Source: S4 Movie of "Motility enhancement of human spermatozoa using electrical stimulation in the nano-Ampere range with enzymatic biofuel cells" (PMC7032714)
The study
The authors place washed human sperm in culture dishes with enzymatic biofuel cells, which pass nano-Ampere currents through the medium, and compare sperm movement with and without stimulation by computer-assisted sperm analysis (CASA).

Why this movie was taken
It is the unstimulated control, cited with S5 Movie (250 nA/cm² stimulation) in the section on asthenozoospermia (poor sperm motility). The caption says only "Control: No stimulated sperm moving pattern", so the asthenozoospermic origin is inferred from the text and file order. The methods describe positive phase contrast with a 10× objective; no fluorescent marker is described. Red and blue lines and yellow circles are overlays, apparently from the CASA software. CASA sorts sperm into progressive, non-progressive and immotile, but the paper does not give the colour code. Single panel, scale bar 100 µm. 25 frames; frame interval and incubation time are not stated.

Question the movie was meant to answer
How do sperm move without electrical stimulation: which move, how far, and along what kind of path?

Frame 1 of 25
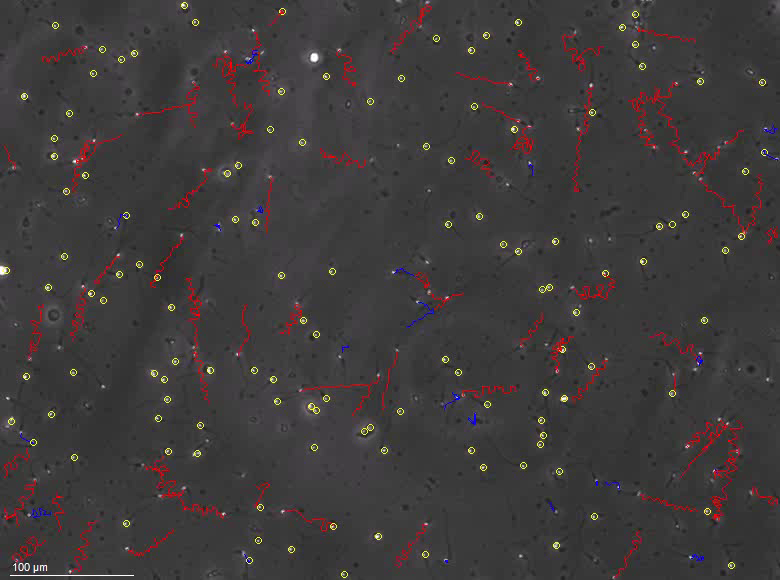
Each human sperm is a compact head carrying the paternal genome, a mitochondria-packed midpiece and a long flagellum. Dynein motors, burning ATP from glycolysis and respiration, slide the microtubule doublets of the flagellar axoneme, and the resulting bend waves push the cell forward while its head swings from side to side. Membrane voltage, pH and Ca²⁺ tune that beat in other work, so a weak current might plausibly alter it. This unstimulated dish provides the baseline, probably from a man with poor sperm motility.

The population is strongly mixed. About 120 heads carry a circle, probably CASA's immotile class, and they outnumber the tracked cells, though not by far. Several dozen cells have long paths, most spanning about 25–50 µm, probably the progressive class; about twenty shorter paths, mostly under 15 µm, probably mark cells that beat without getting far. The longest lines, 60–100 µm, are probably joined tracks of neighbours, since several already carry two or more heads. Many paths zigzag, as expected when the head yaws with the beat, while others are nearly straight. Headings show no obvious common direction, which argues against bulk flow carrying the cells.

Because paths are already drawn in the first frame, they summarise tracking rather than movement seen so far. Stillness alone also cannot separate dead sperm from live cells with silent flagella.

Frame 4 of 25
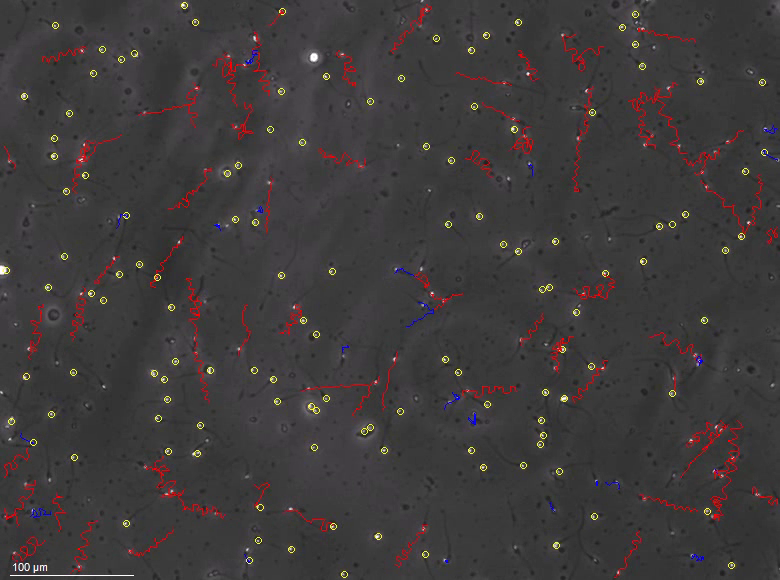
The motile sperm are now visibly propelling themselves. Many heads that began at one end of a long path have moved several micrometres along it, roughly 5–8 µm over three frame intervals, or about 2 µm per interval for the faster ones. At that pace the whole clip would cover some 45–50 µm, which fits many of the drawn paths and supports reading them as complete tracks. Neighbouring cells travel in different, even opposite, directions while the circled heads stay put, further evidence that flagellar thrust rather than flow carries them.

Some cells on short paths also shift, but less, probably because their beat is weak or asymmetric and yields little net progress. Lack of a path does not mean lack of thrust, however: on the left, one sperm with neither path nor circle swims about 12 µm in these three intervals, faster than most tracked cells. Near the field's centre-right, another without a path changes brightness and outline while moving about 4 µm, perhaps rolling or leaving focus as it swims. Among the circled sperm, at least one visible tail keeps much the same shape, consistent with a silent axoneme, though the cell could still be alive.

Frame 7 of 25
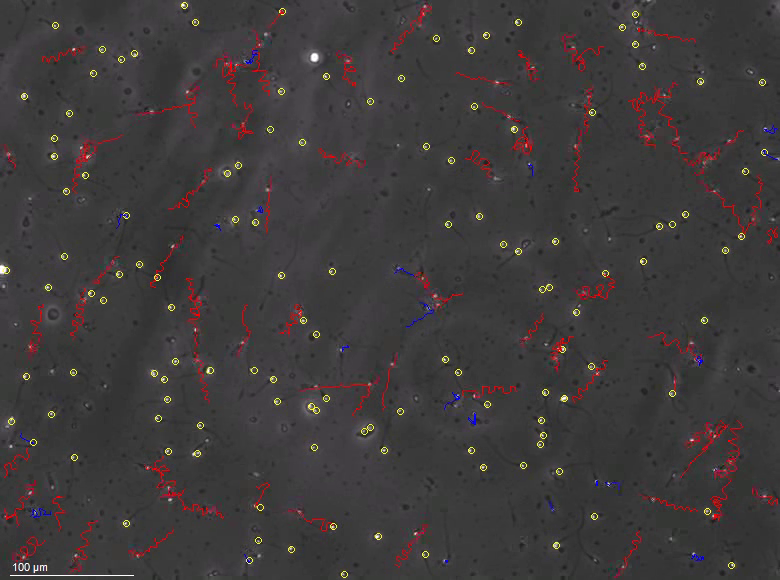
The motile sperm keep swimming without a visible change in gait. The long, nearly straight line at upper right carries two sperm swimming the same way, one well behind the other, so it probably joins two tracks; the leading head gains roughly 6 µm and the follower about 5 µm. A head on a level path beside it also gains about 6 µm, near the earlier pace. On the large zigzag line farther right, which several sperm share, one head swings sideways, then back by frame 7, while edging forward. This shows that the zigzags follow the head itself, probably recoiling against its flagellar bends, so much of its motion is lateral rather than net progress. Nearby, another head barely advances along its part of that line, so speed varies among tracked cells.

A head that has no path under it alternates between bright and dim as it moves about 10 µm, swinging sideways, toward the nearer end of a short zigzag path. A rolling, flattened sperm head can blink this way, although its contrast also switches with focus (PMC10729817). Lack of a path therefore need not mean poor propulsion, and some paths may begin partway through the clip. The circled sperm remain in place.

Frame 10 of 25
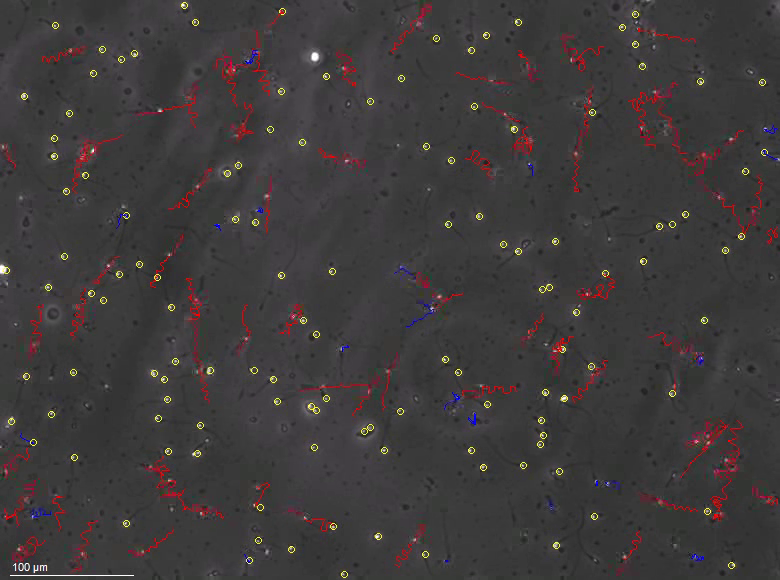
The swimming sperm hold their gait, and cells under the same conditions still differ in speed. The leading head on the long, nearly straight line at upper right advances about 6 µm in small, even steps, and one on a level path at upper left gains about 6 µm in a different direction. Two nearby swimmers gain only about 3–4 µm. Their flagella may generate less thrust, or their head swing may be at a slower phase; three frame intervals cannot separate these.

The head on the curling path at centre-right swings about 6 µm from one side to the other yet gains only about 4 µm along its path. Its beat spends much of the head's motion sideways, so its net progress is slower than a straight swimmer's without the cell having stopped.

At the field's centre, two sperm on converging courses meet head to head near frame 9. The flickering sperm without a path under it swings widely, by some 8–9 µm, near one end of a short zigzag path, gaining only 2–3 µm along the path's direction while still alternating bright and dim. This fits a beating, probably rolling cell, although focus changes remain possible. The circled sperm stay fixed.

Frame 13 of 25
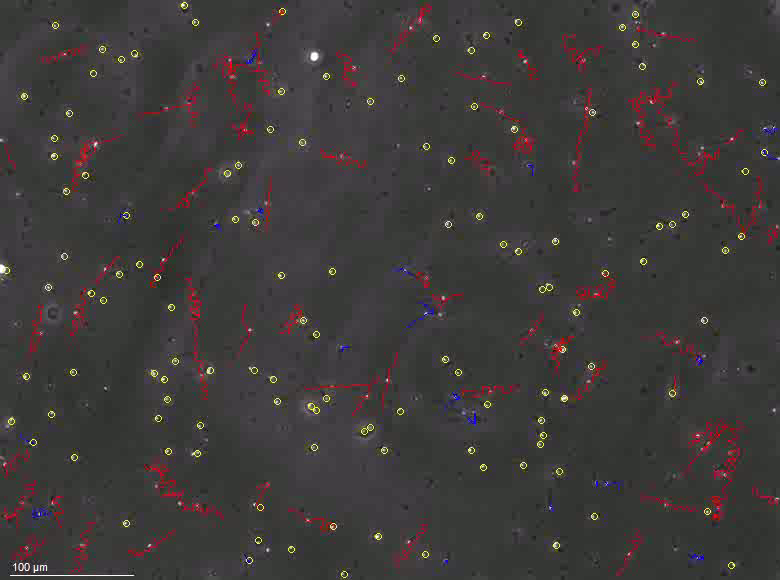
The swimming sperm keep converting ATP into thrust at a steady rate. At their size, viscosity overwhelms inertia and a sperm cannot coast, so every step forward needs a flagellum that is still beating. On the left side, one head advances about 6–7 µm down its path in small steps, another about 7 µm up a neighbouring path, and a third about 5–6 µm along the level path above. Their differing headings again rule out shared drift, and none shows a clear slowdown by mid-clip, so these cells' energy supply appears to hold without stimulation.

The two sperm that met at the field's centre separate again, each apparently continuing on its own heading, so the close pass neither stops nor visibly turns them. The drawn paths change or end at that meeting point, so at least some of the short, tangled lines there are probably pieces of ordinary swimmers' tracks. Elsewhere a nearly straight swimmer gains about 5 µm beside a sperm on a short, tangled path that makes no clear headway. Since they share almost the same medium, that difference probably lies in each cell's beat, though surface sticking is possible.

The circled sperm remain fixed. Tails are harder to see now because compression has erased faint detail, so their disappearance does not show a change in beating.

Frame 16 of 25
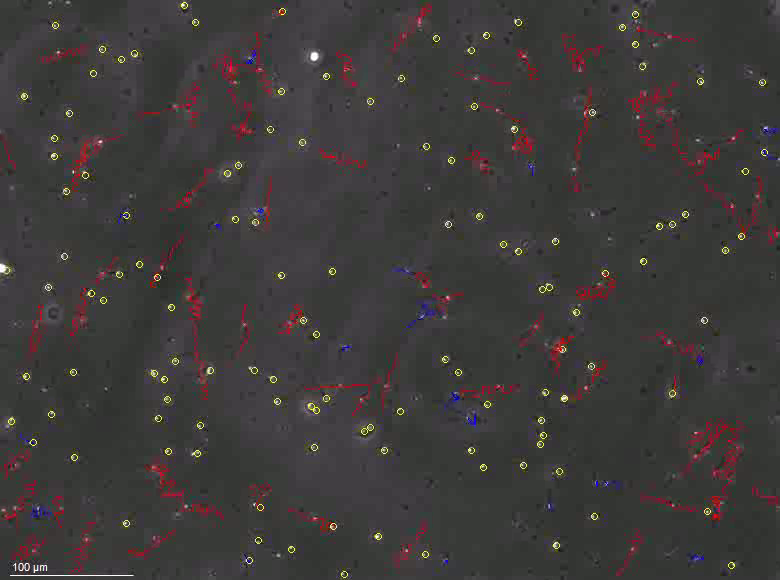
The swimming sperm keep their gait, and the head swing that accompanies the beat is clearest now in the cell on the curling path at centre-right. Its head steps about 4–5 µm to one side and then back at almost every frame, yet works its way about 6 µm along, so lateral recoil and forward thrust continue together. A swing that repeats every two frames is the fastest rhythm this sampling can show, so the true beat may be quicker and missed.

On the V-shaped path at far right, one sperm gains about 7 µm toward the vertex while another on the opposite arm moves about 5–6 µm away from it. The V is therefore not one cell's turn in progress, and two tracks probably meet there.

The head without a path near centre-right brightens, then blurs, while gaining another 4 µm or so. It now lies about 20 µm from where it began, so it is a swimmer, roughly half as fast as the quickest tracked cells, whose flicker probably comes from rolling or changing focus. The circled sperm stay put.

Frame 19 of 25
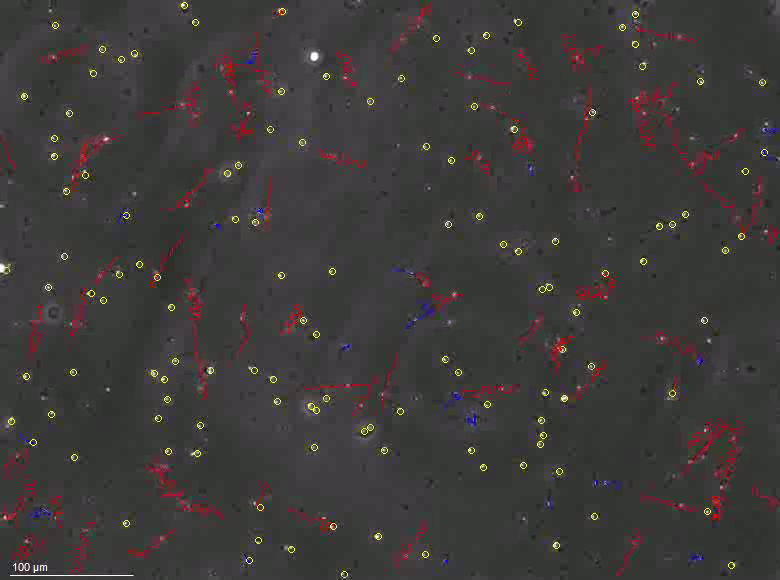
The swimming sperm still beat and advance at much the same pace: the head on the level path below the field's centre gains about 6 µm, and one near the tip of a short path at the centre gains a similar distance. Two others on gently sloping paths at upper right cover about 5–6 µm, so propulsion remains modestly unequal, probably reflecting differences in beat amplitude, frequency or symmetry.

The long, nearly straight line at upper right still carries its two heads. The leading one advances about 7 µm toward the line's end, while the follower, now beside a circled sperm, gains only about 4 µm. The follower has not yet reached the place where the leader began, so the line's full length overstates either cell's progress.

A head beside the central short, tangled path moves about 5–6 µm away from it over clear ground. This is probably one of the two sperm that met there earlier: it entered along a drawn path and kept its heading after that path stopped. The tracking, rather than the cell's flagellum, seems to have failed at the encounter. The circled sperm remain fixed, even with swimmers close by.

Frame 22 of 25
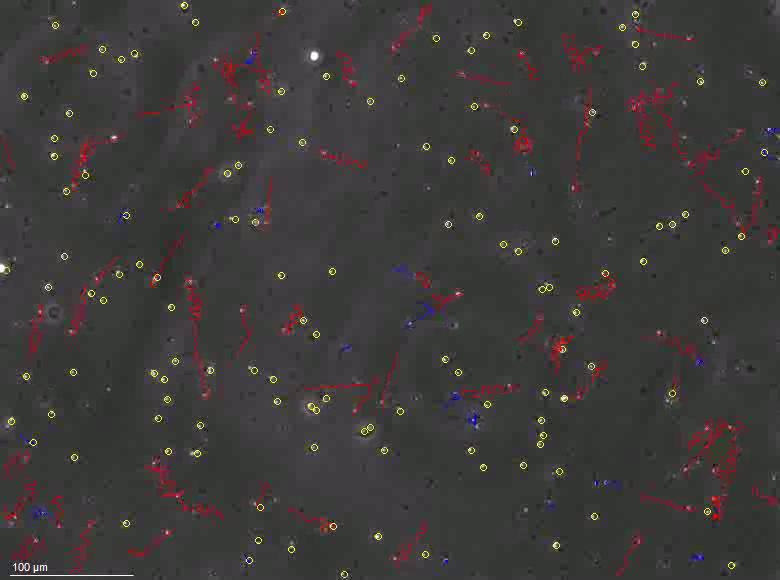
The swimming sperm are nearing the ends of their recorded runs without slowing. The bright head at upper left advances about 6 µm in fairly even steps, leaving roughly 6 µm of path, about what its pace would cover by frame 25. This supports reading its path as a track over the clip. On the diagonal path below it, another head gains a similar distance while swinging sideways, so lateral recoil and forward thrust still go together.

At mid-left, a swimmer slips past a circled sperm and moves about 6–7 µm, while the circled cell stays put. Any flow from the passing flagellum is too weak to shift it visibly, or the cell is stuck to the surface.

If the camera ran near 25 frames per second, common for CASA but not stated here, these faster movers would swim at around 50 µm/s and the slower ones at perhaps 20–30 µm/s. Swimming at that speed would not be feeble, so any weakness in the sample would have to lie more in the share of cells that move; here circled sperm outnumber the heads moving on paths by only about three to two.

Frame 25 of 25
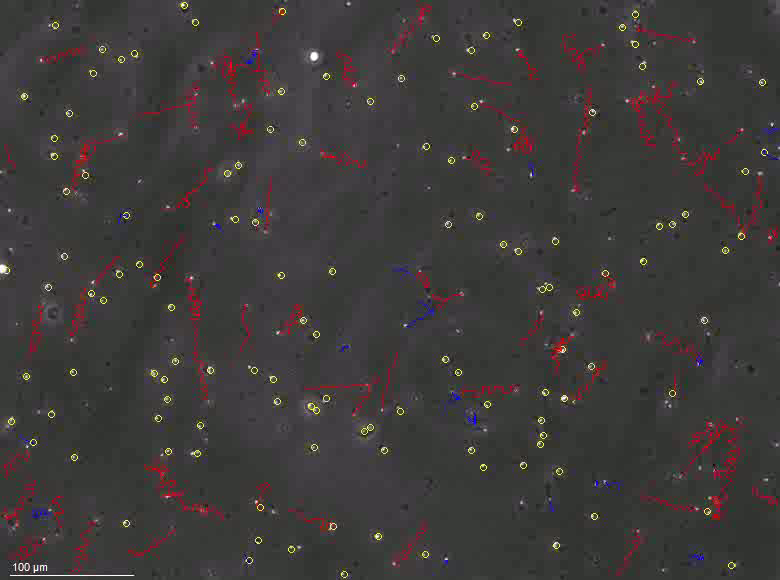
The motile sperm keep swimming to the last frame, so their axonemes still have ATP to spend and none clearly tires over this short clip. The bright head at upper left gains another 6 µm or so and lies almost at its path's end, as its steady pace predicted. At mid-left, one head travels about 6–7 µm and ends slightly beyond its drawn path, so some tracks probably stop before the cell does. Another, at the lower end of a short path nearby, moves about 4–5 µm in a different direction.

The circled sperm end where they began, with silent axonemes, beats too weak to move them, or heads stuck to the surface.

Without stimulation, then, this sample holds active swimmers, mostly covering tens of micrometres along straight to strongly zigzag paths, among a somewhat larger number of stationary cells. That mix is compatible with poor motility but does not by itself demonstrate it, because the paper's other unstimulated movie shows a similar split. Nor can the clip show why the still cells are still, or whether current could recruit them.

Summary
Human sperm swim by dynein-driven bending of the flagellum. ATP powers the beat, and each bend pushes the cell forward while its head swings sideways. With no inertia to coast on, any sustained advance requires an active beat.

In this unstimulated sample, about 120 circled sperm stayed in place from frame 1 to frame 25, while roughly 85 tracked heads, plus some untracked ones, moved. By frame 4 the faster cells had advanced about 5–8 µm, and they kept near 2 µm per frame through frame 25 without clear tiring; slower swimmers made about 0.7–1.5 µm per frame. Neighbours travelled in different directions, so thrust rather than flow carried them. Some heads swung widely (frames 7 and 16), others went nearly straight, and a few made little headway. The cell on the curling path swung some 4–6 µm from side to side but kept progressing at about 1–2 µm per frame. Two sperm met at the centre near frame 9 and apparently passed, each keeping its heading, although their drawn paths broke there. Several long lines carry two or more cells from the first frame, so drawn lengths can overstate one cell's travel.

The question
The movie answers it partly. Without stimulation, more marked sperm stay still than swim, by about three to two (compare frames 1 and 25). Several dozen swim, most covering about 25–50 µm along nearly straight to strongly zigzag paths; a smaller group has short paths, some from weak swimmers and some probably fragments of ordinary tracks. Frames 4, 7, 16 and 25 show the swimming best.

Speed in µm/s is unknown because the frame interval is missing. The overlay classes are inferred, some moving cells lack paths, and one field cannot represent the whole sample. The paper's other unstimulated movie (S1) shows a similar split, so this field does not by itself demonstrate poor motility. This control alone says nothing about what current does.

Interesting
1. Stationary cells form a distinct class, typically shifting only about 0.3 µm over the clip, whereas swimmers are graded from slow to fast. The fixed cells may be dead, quiescent or stuck. I am confident of the split but not its cause. A vitality stain, caffeine or another phosphodiesterase inhibitor, and a non-stick coating would separate these.

2. Straight and zigzag swimmers can make similar net progress. Their beats may differ in amplitude or asymmetry, perhaps through Ca²⁺ or capacitation state, or the cells may roll differently near the surface. The path difference is clear, the mechanism a guess. High-speed flagellar imaging with a Ca²⁺ indicator could test it.

3. Tracking misses or breaks some swimmers. One sperm on the left travelled about 55 µm and one at centre-right about 20 µm by frame 16, neither with a path. A flickering head joined a drawn path only around frame 11, and the central pair's paths broke where they met. Rolling, defocus and close encounters could all cause this and make CASA undercount progressive cells. I am confident of the movement, less sure of the causes. Manual counts and three-dimensional holographic tracking would measure the bias.

